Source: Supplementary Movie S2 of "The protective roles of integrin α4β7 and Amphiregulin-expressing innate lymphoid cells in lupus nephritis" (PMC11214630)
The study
The authors study group 2 innate lymphoid cells (ILC2s) of the mouse kidney and ask which adhesion molecules, in particular integrin α4β7, and which ligands are involved in how these cells behave in healthy and inflamed kidneys.

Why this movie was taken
It is one of four live recordings of ILC2s sorted from the kidneys of mice injected with IL-33, placed on plates coated with one of four ligands (MAdCAM-1, VCAM-1, E-cadherin or fibronectin). The file does not say which ligand; from the order in the text this one is probably VCAM-1, but that is unsure. Single panel, greyscale transmitted light, no fluorescent marker. Imaged with a 60x magnification at 37 °C and 5% CO2, one frame every 30 s; the printed clock runs from 00:00 to 00:21, read as hours:minutes (about 21 min). No scale bar.

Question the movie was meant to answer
How do kidney ILC2s behave on a surface coated with this ligand, in attachment, shape and any movement over time?

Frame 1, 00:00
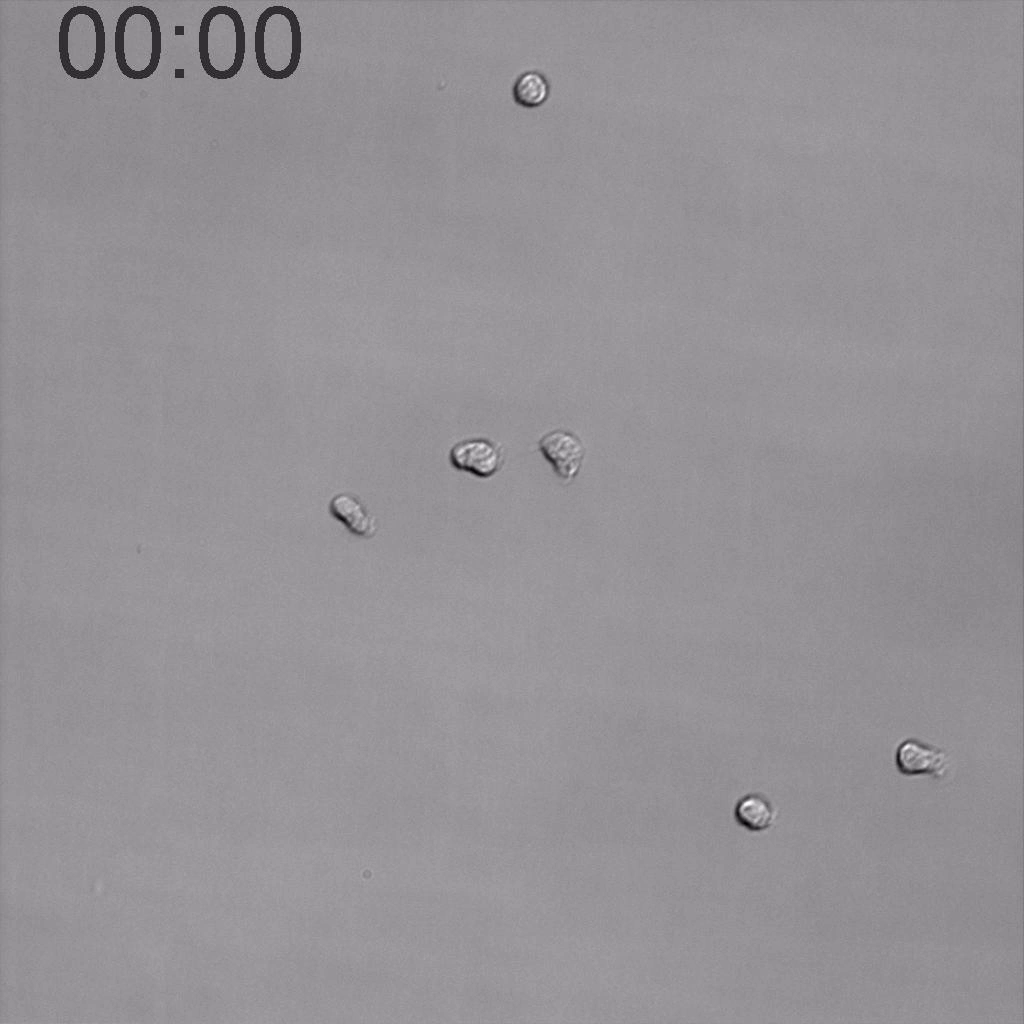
Group 2 innate lymphoid cells are tissue-resident lymphocytes that respond to the alarm cytokine IL-33 by multiplying and releasing type 2 cytokines such as IL-5 and IL-13. Their integrins anchor them and give them traction: in lymphocytes generally, α4β7 binds MAdCAM-1, VCAM-1 and fibronectin, α4β1 binds VCAM-1 and fibronectin, and αEβ7 binds E-cadherin. Engaged integrins couple to actin, which pushes the front forward while myosin II contracts the rear. Here the IL-33-expanded kidney cells meet a single ligand, probably VCAM-1, with no stroma or neighbouring tissue, so the test is whether that ligand alone supports attachment, polarity and crawling.

The six cells are already in different states. The uppermost cell is a compact sphere, as expected of a lymphocyte that is unpolarised or weakly attached, and the lower of the two cells on the right is nearly round. The other four have broken symmetry: one is elongated, two neighbours are broad and irregular, and the far-right cell has a rounded body with a thin, ragged extension at one end. These shapes suggest active cortical actin and probably some grip on the coating. One frame cannot show adhesion strength, or whether that extension is a leading protrusion or a trailing uropod.

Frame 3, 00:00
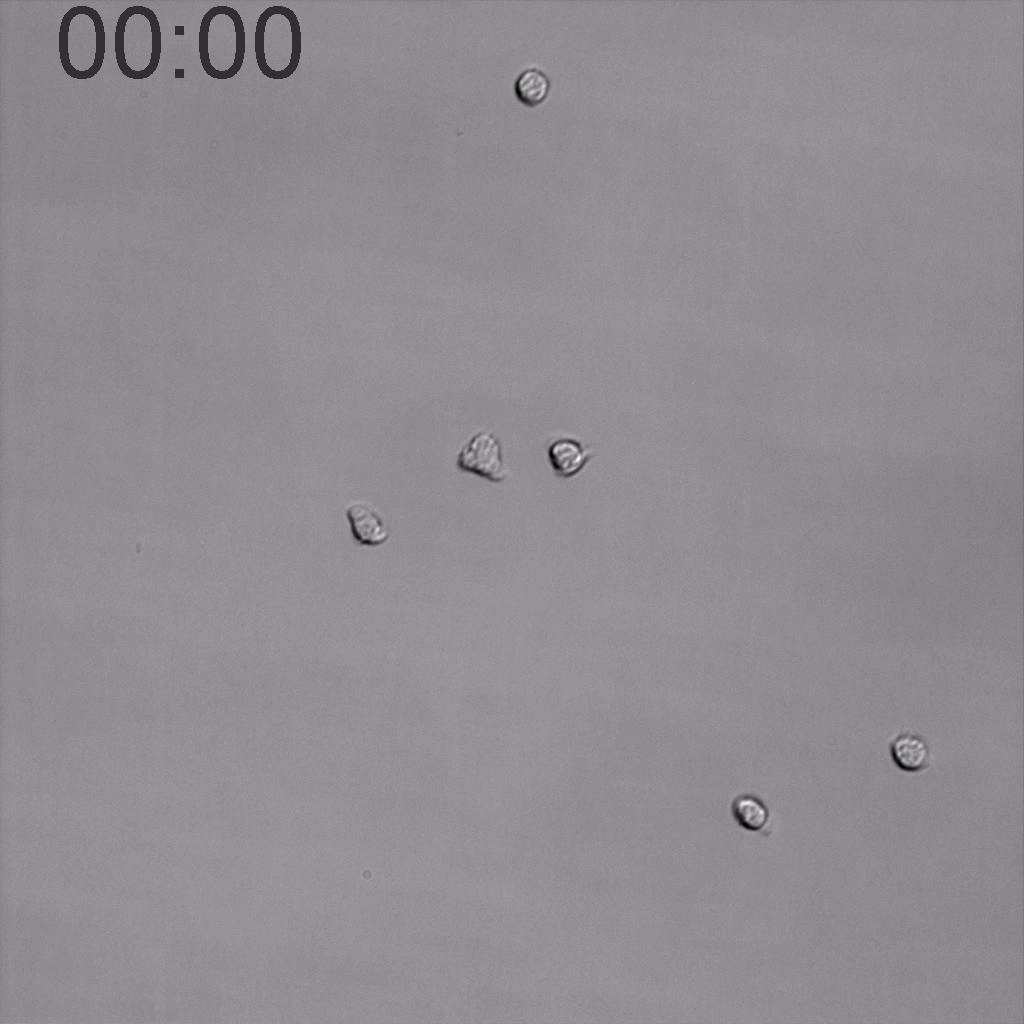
The ILC2s remodel their cortex within about one 30 s frame interval, and the shape change far outpaces net travel. The elongated cell is the exception: both its ends advance together by roughly half a lymphocyte diameter toward its broadening end. Coordinated front extension and rear retraction probably drive this, with integrins providing the traction, though one step cannot exclude passive drift.

The neighbouring pair moves in opposite ways. One cell flattens into a broad triangle with a drawn-out corner, suggesting actin-driven spreading on the coating, while the other pulls in to a compact body with a thin side process, probably through myosin II contraction. The far-right cell withdraws its ragged extension and rounds up, its body edging slightly away from that side. That fits a retracting tail better than a leading edge, but an abandoned protrusion is equally plausible. The uppermost cell stays round and nearly in place, so the ILC2s do not respond uniformly.

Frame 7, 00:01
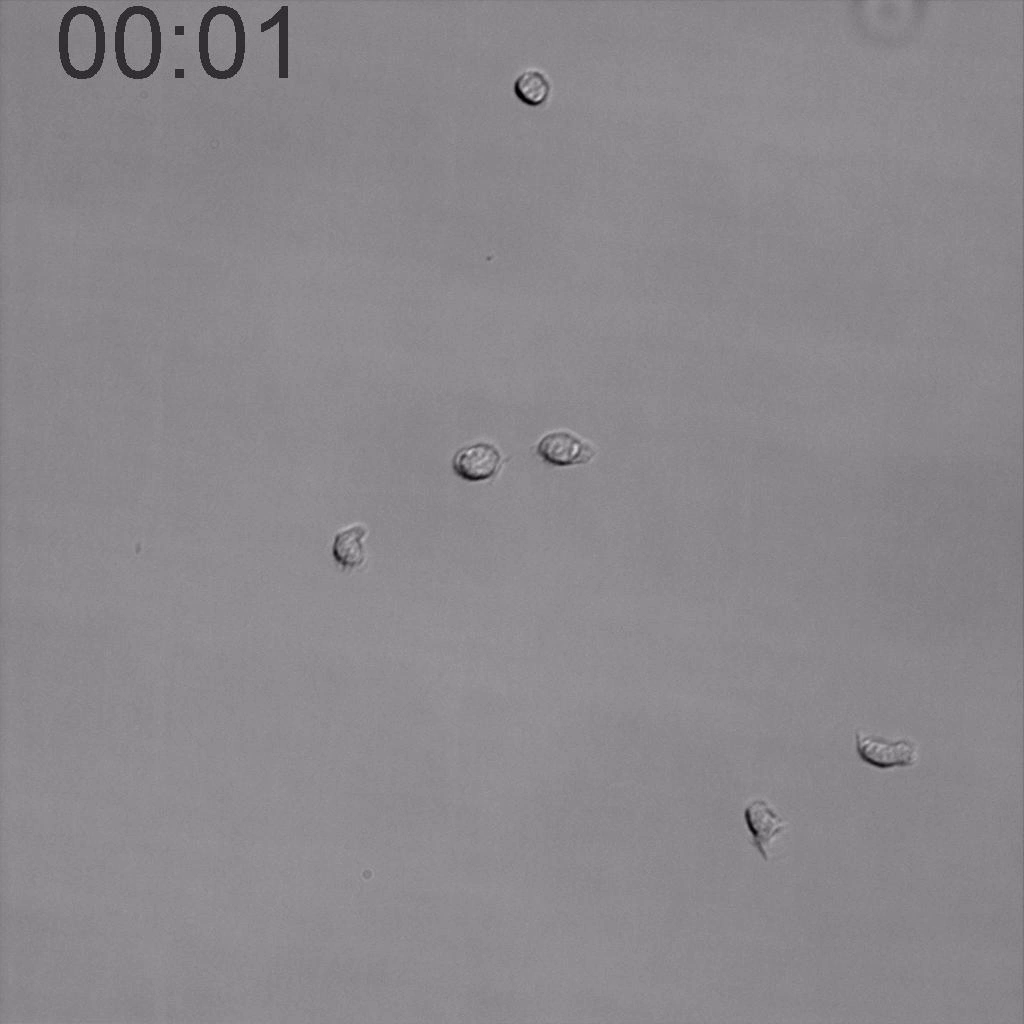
The ILC2s are now crawling as well as changing shape, in an amoeboid style. The elongated cell keeps its broad end in front but turns through roughly a right angle, covering about three-quarters of a lymphocyte diameter in a minute, so its direction is not yet fixed. Its body leads with fine projections while a narrow lobe trails and hooks. The far-right cell flattens from a sphere into a wedge, then stretches into a crescent and shifts toward its newly extended end. Because these cells and the lower right cell move in different directions while the uppermost sphere stays put, shared fluid drift is now an unlikely explanation.

In the neighbouring pair, the compact cell first pushes out a flat lobe on the side facing its partner. Its body then fills that lobe, leaving a narrow tail behind. Actin protrusion followed by myosin-driven squeezing of the rear would produce this order. Its partner loses its triangular spread and becomes oval, keeping only a fine filament on one side, so its spreading was transient. Such quick turnover suggests weak, short-lived integrin contacts rather than firm anchorage, though neither molecule is visible here.

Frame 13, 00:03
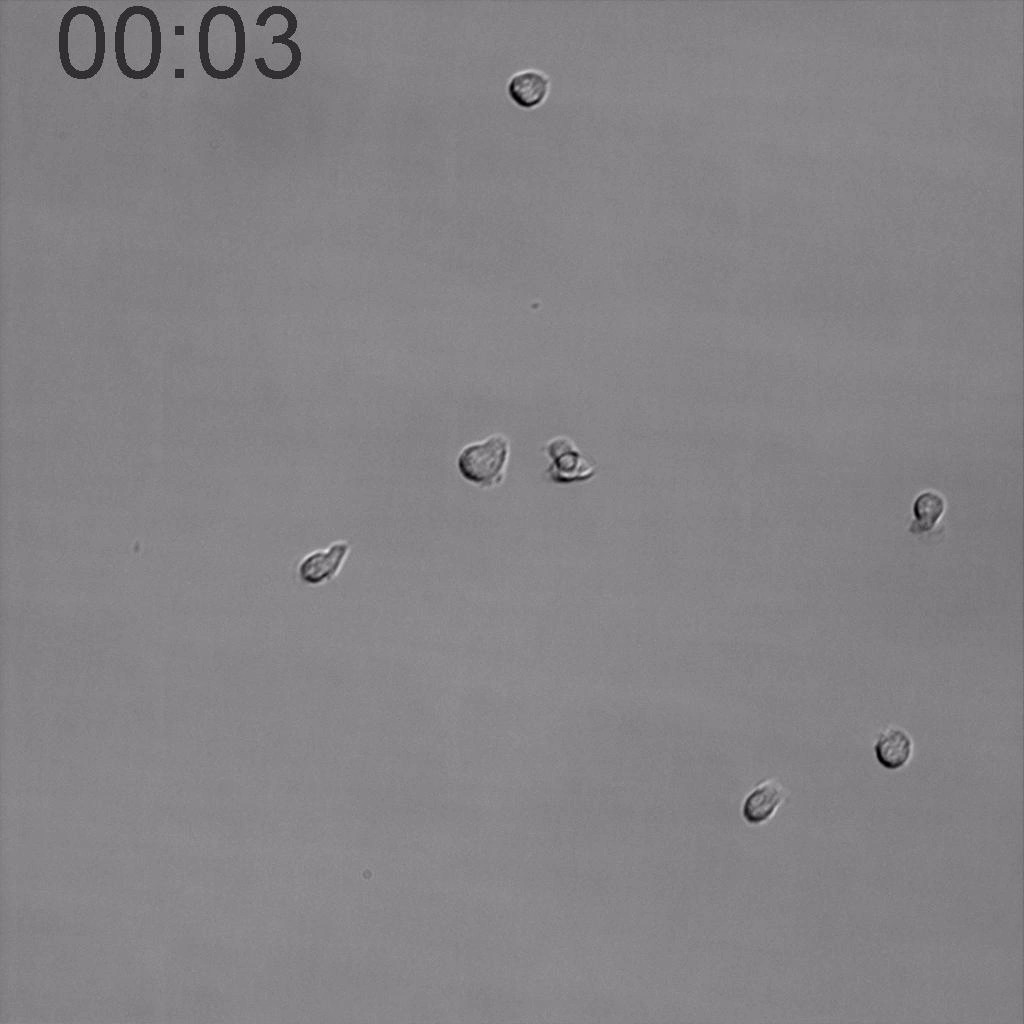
A seventh ILC2 settles from the medium and begins shaping itself on the coating. It appears as an out-of-focus sphere, comes into the plane of the other cells while still moving sideways, then nearly stops and puts out a flat, ragged lobe beside its round body. Capture by ligand-bound integrins followed by actin-driven spreading would explain this, within about a minute of landing. Settling alone could also stop a cell, so the new lobe is the better sign of engagement.

The leftmost cell repeats its crawling cycle: a narrow process reaches forward, the body flows into it, and the rear becomes the thin tail. The lower right cell instead withdraws its tail, rounds up, then re-elongates with little travel. The far-right crescent also collapses to a sphere, so its earlier shift did not become sustained migration. The neighbouring pair reshape nearly in place, one throwing out several lobes. Polarity is therefore repeatedly lost and rebuilt, and only some episodes yield displacement.

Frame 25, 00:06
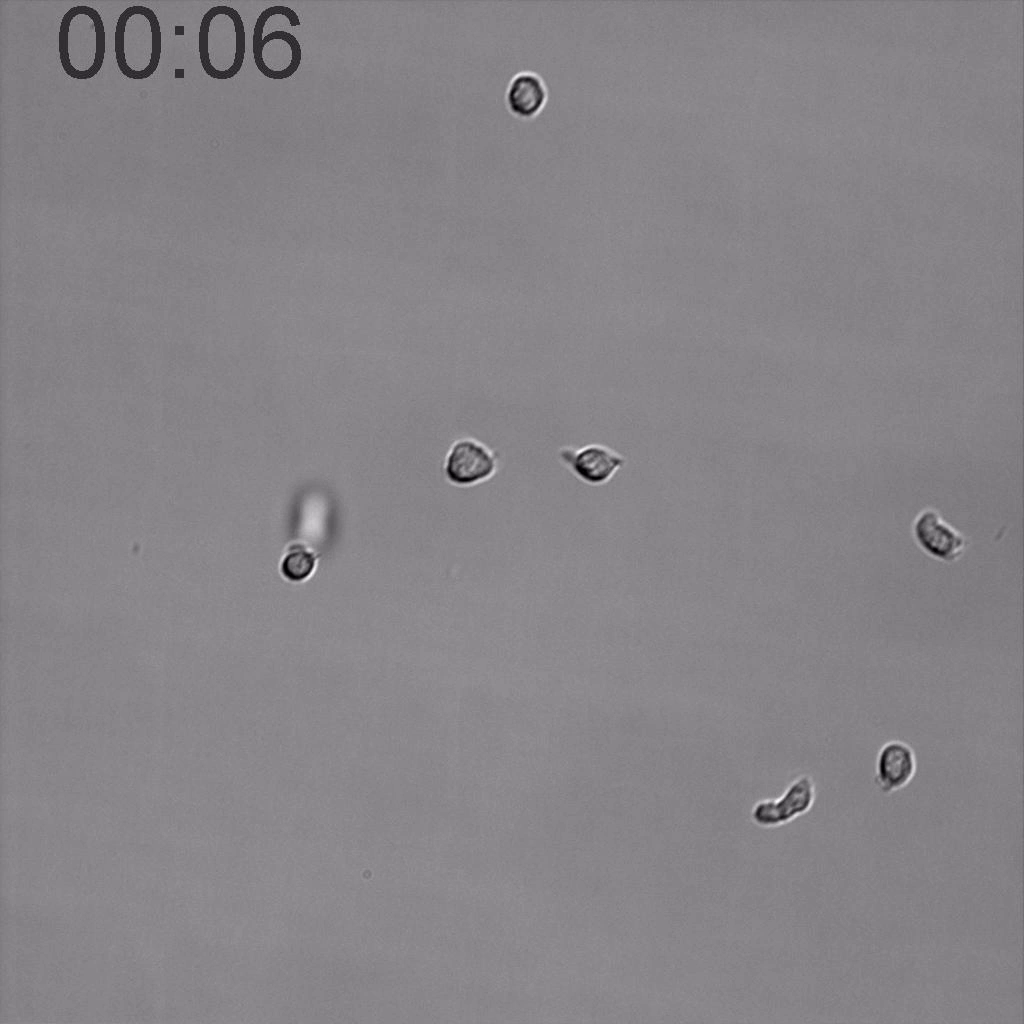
The ILC2s keep trading polarity for roundness, and the role of crawler changes hands. The leftmost cell loses its long axis within about 30 s, stays compact with brief lobes, and ends as a near sphere less than one diameter from its start. Its front probably failed to stabilise, so its earlier crawling was an episode rather than a fixed trait.

The lower right cell does the reverse: it rounds up for about a minute, then pushes out lobes and stretches into a waisted, two-lobed shape, its forward end advancing further than its rear moves. Amoeboid squeezing explains this better than division, since no separation is seen. In the pair, the right-hand cell becomes spindle-shaped and moves away from its partner, drawing a thin tail. The newly landed cell elongates and bends, supporting engagement rather than mere settling.

A blurred body, probably another cell still in suspension, appears above the leftmost cell; different focal depths mean contact cannot be claimed.

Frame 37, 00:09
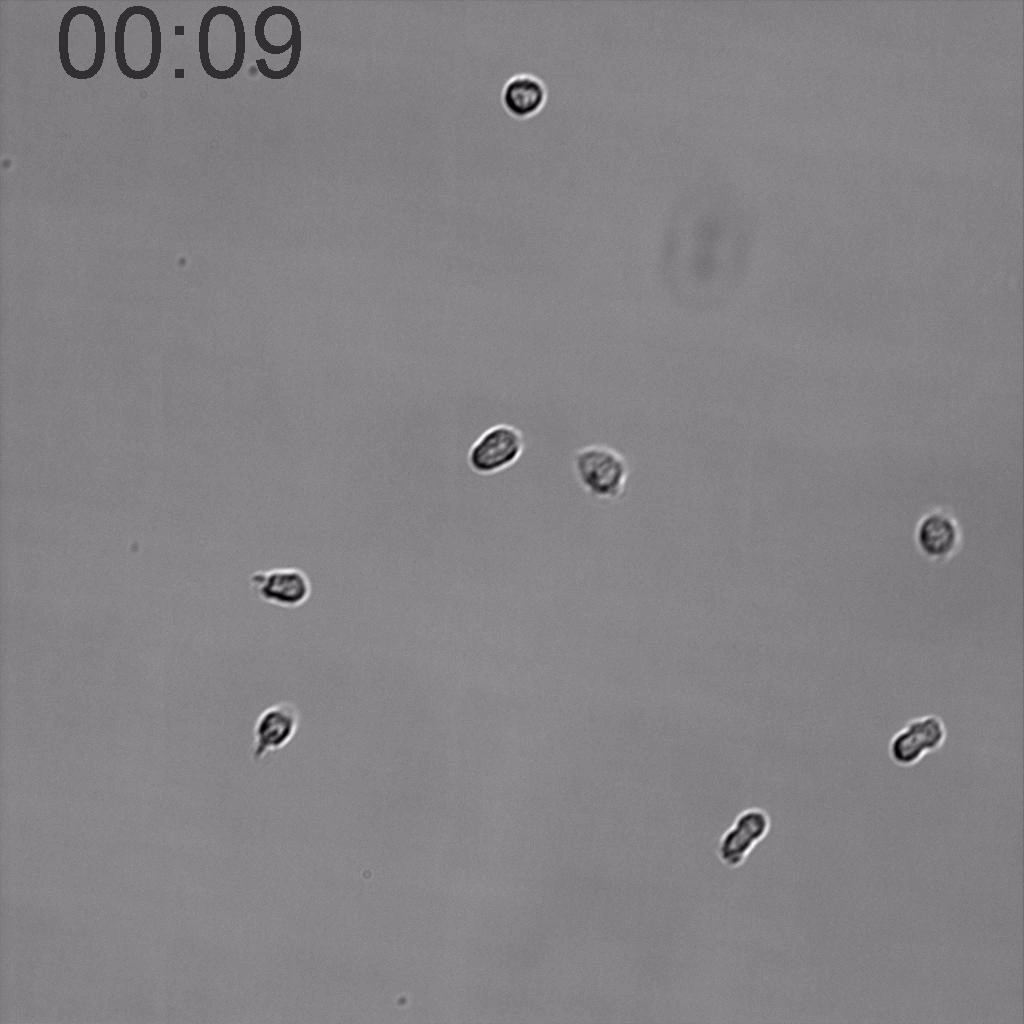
An eighth ILC2 settles and engages the coating, probably the blurred cell seen above the leftmost one, though the landing itself was missed. It throws out short lobes in several directions while its whole body already shifts steadily one way, covering most of a diameter in two and a half minutes. It then gathers into a compact body with a thin process pointing along its line of travel. Competing actin fronts with a slight bias would explain this, so here movement begins before a single stable front is visible. Its path lies roughly along the direction in which the suspended cell was carried, so a weak push from the medium cannot be excluded.

The waisted cell withdraws the end that had been advancing, rounds into a single body and re-elongates, which further weakens division. It now moves over one diameter in nearly the reverse direction. Its right-hand neighbour also becomes waisted and moves the opposite way, so drift cannot explain both.

The spindle cell's departure was not sustained: it condenses ahead of its tail, then spreads broadly back over that area. The leftmost cell swings its process around its body while shifting only about half a diameter, suggesting an unstable polarity axis. The seventh cell rounds in place, and the uppermost sphere still shows no sign of engagement.

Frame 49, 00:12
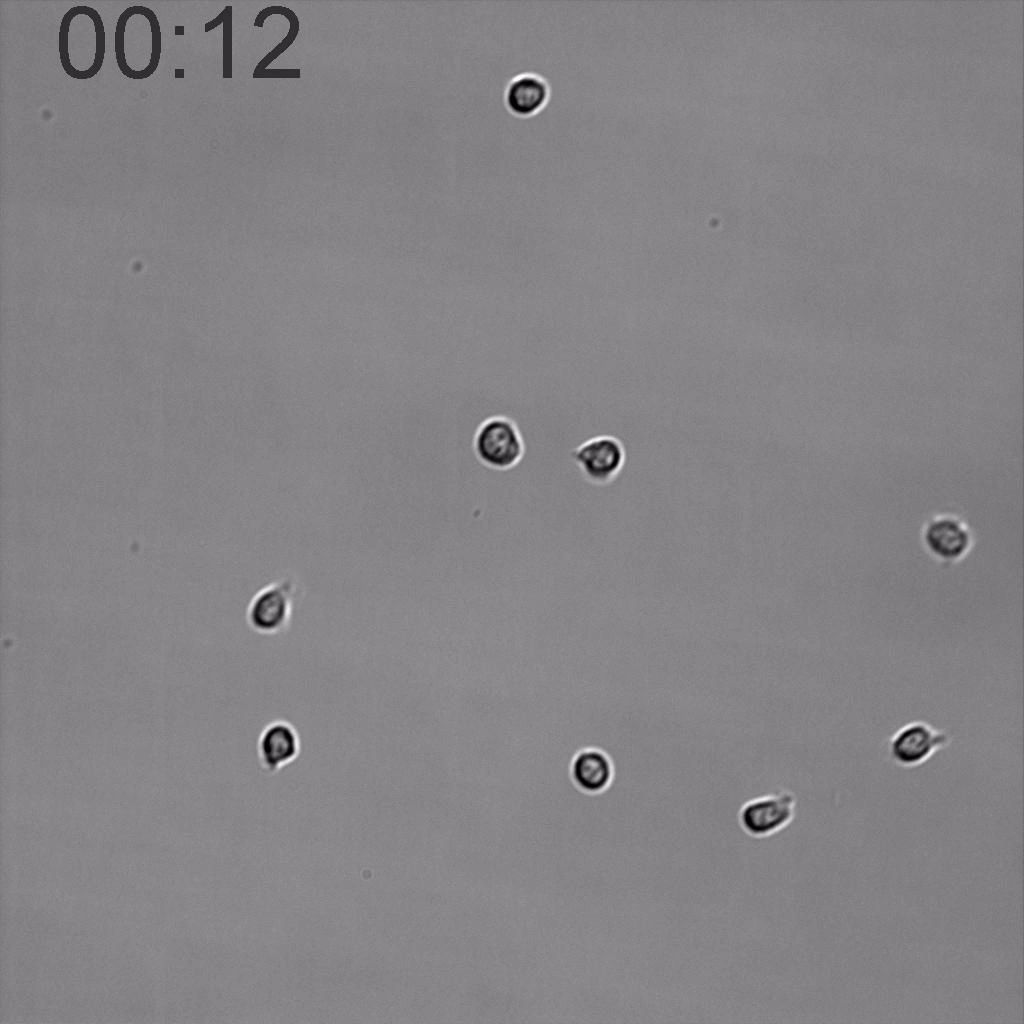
The ILC2s keep remodelling, but none travels a full cell diameter net, so protrusion yields only short steps. The lower of the two lower right cells, the best recent crawler, reverses: within about a minute its body gathers back toward its former rear by roughly two-thirds of a diameter, stays nearly round, then puts out a process. Its front probably lost grip or was contracted back. Its neighbour pulls into a compact body, spreads again and ends with a thin tail almost where it began.

The upper of the two left cells crawls slowly. It stretches into a waisted form led by a thin tip, and its body then draws into that leading half while the opposite end follows, for a gain of about two-thirds of a diameter. This order makes the thin extension a front rather than a tail. At the end a fine process appears on the opposite side, so its polarity may be about to flip.

A ninth ILC2 comes down from suspension, out of focus about 30 s before it lands. It then stays fixed but spherical for two minutes, unlike the previous arrivals, so landing does not guarantee spreading. It holds its place although the medium had just carried it several diameters between frames, which suggests some attachment, though flow is slower close to the plate. The uppermost cell briefly bulges, then rounds up again, suggesting an active cortex without sustained engagement.

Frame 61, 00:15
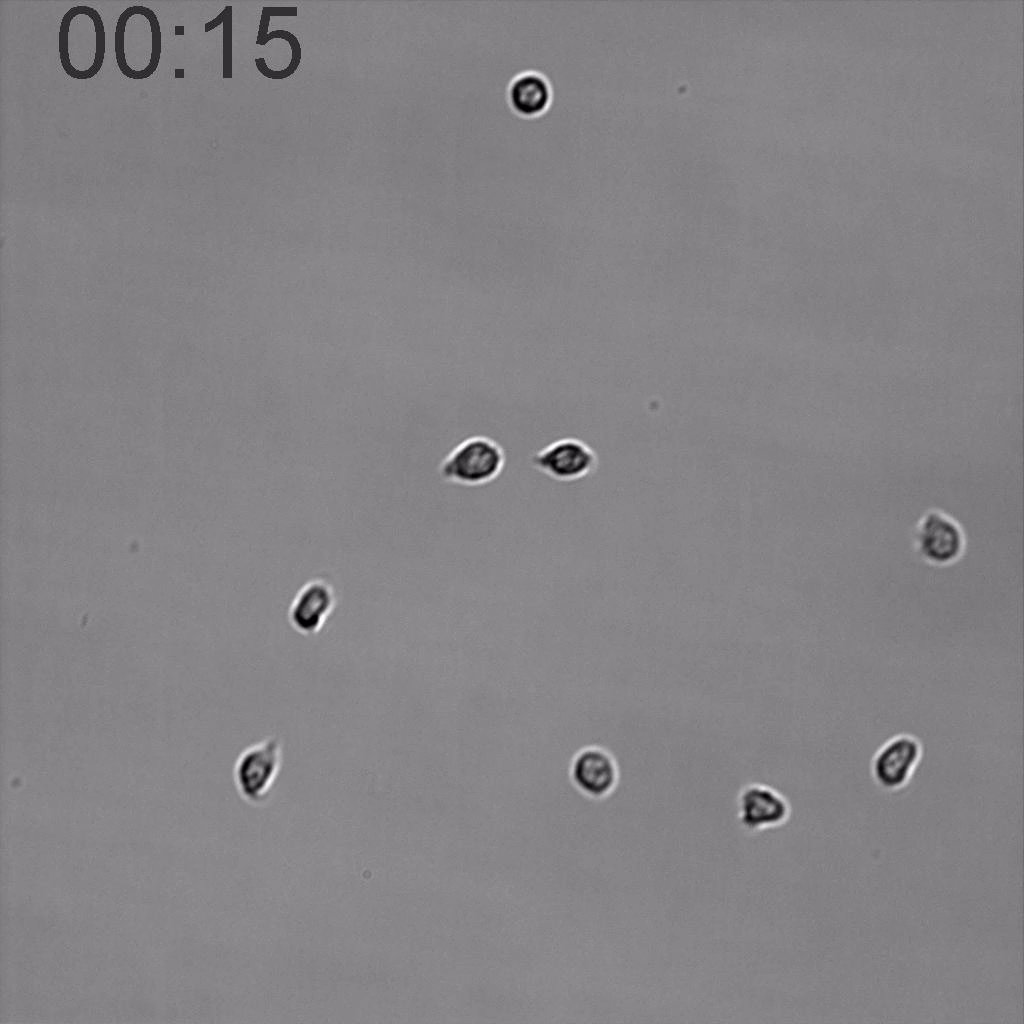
The ILC2s regain some traction: three left-hand cells convert protrusion into travel while the uppermost and ninth cells stay fixed. The upper left cell moves toward the side marked by its fine process, stretching into a rod and covering over one diameter in roughly two minutes. It then rounds up and re-elongates along a new axis, so the process was an exploratory front that succeeded. The lower left cell advances almost a diameter the opposite way, behind a narrow tip at first, and ends with a tail behind it.

In the pair, the left cell first moves most of a diameter away from its partner, both its ends advancing. It then stretches a tapered tip further on, but its body draws partly back from it; the tip may lack grip, or the body may simply lag. The right cell closes in during the last minute without contact, which alone does not show attraction.

The two lower right cells repeatedly extend lobes and collapse: one returns almost to its starting place, the other ends about two-thirds of a diameter away. The ninth cell remains round after several minutes; its slightly larger outline could be slow flattening or a focus change.

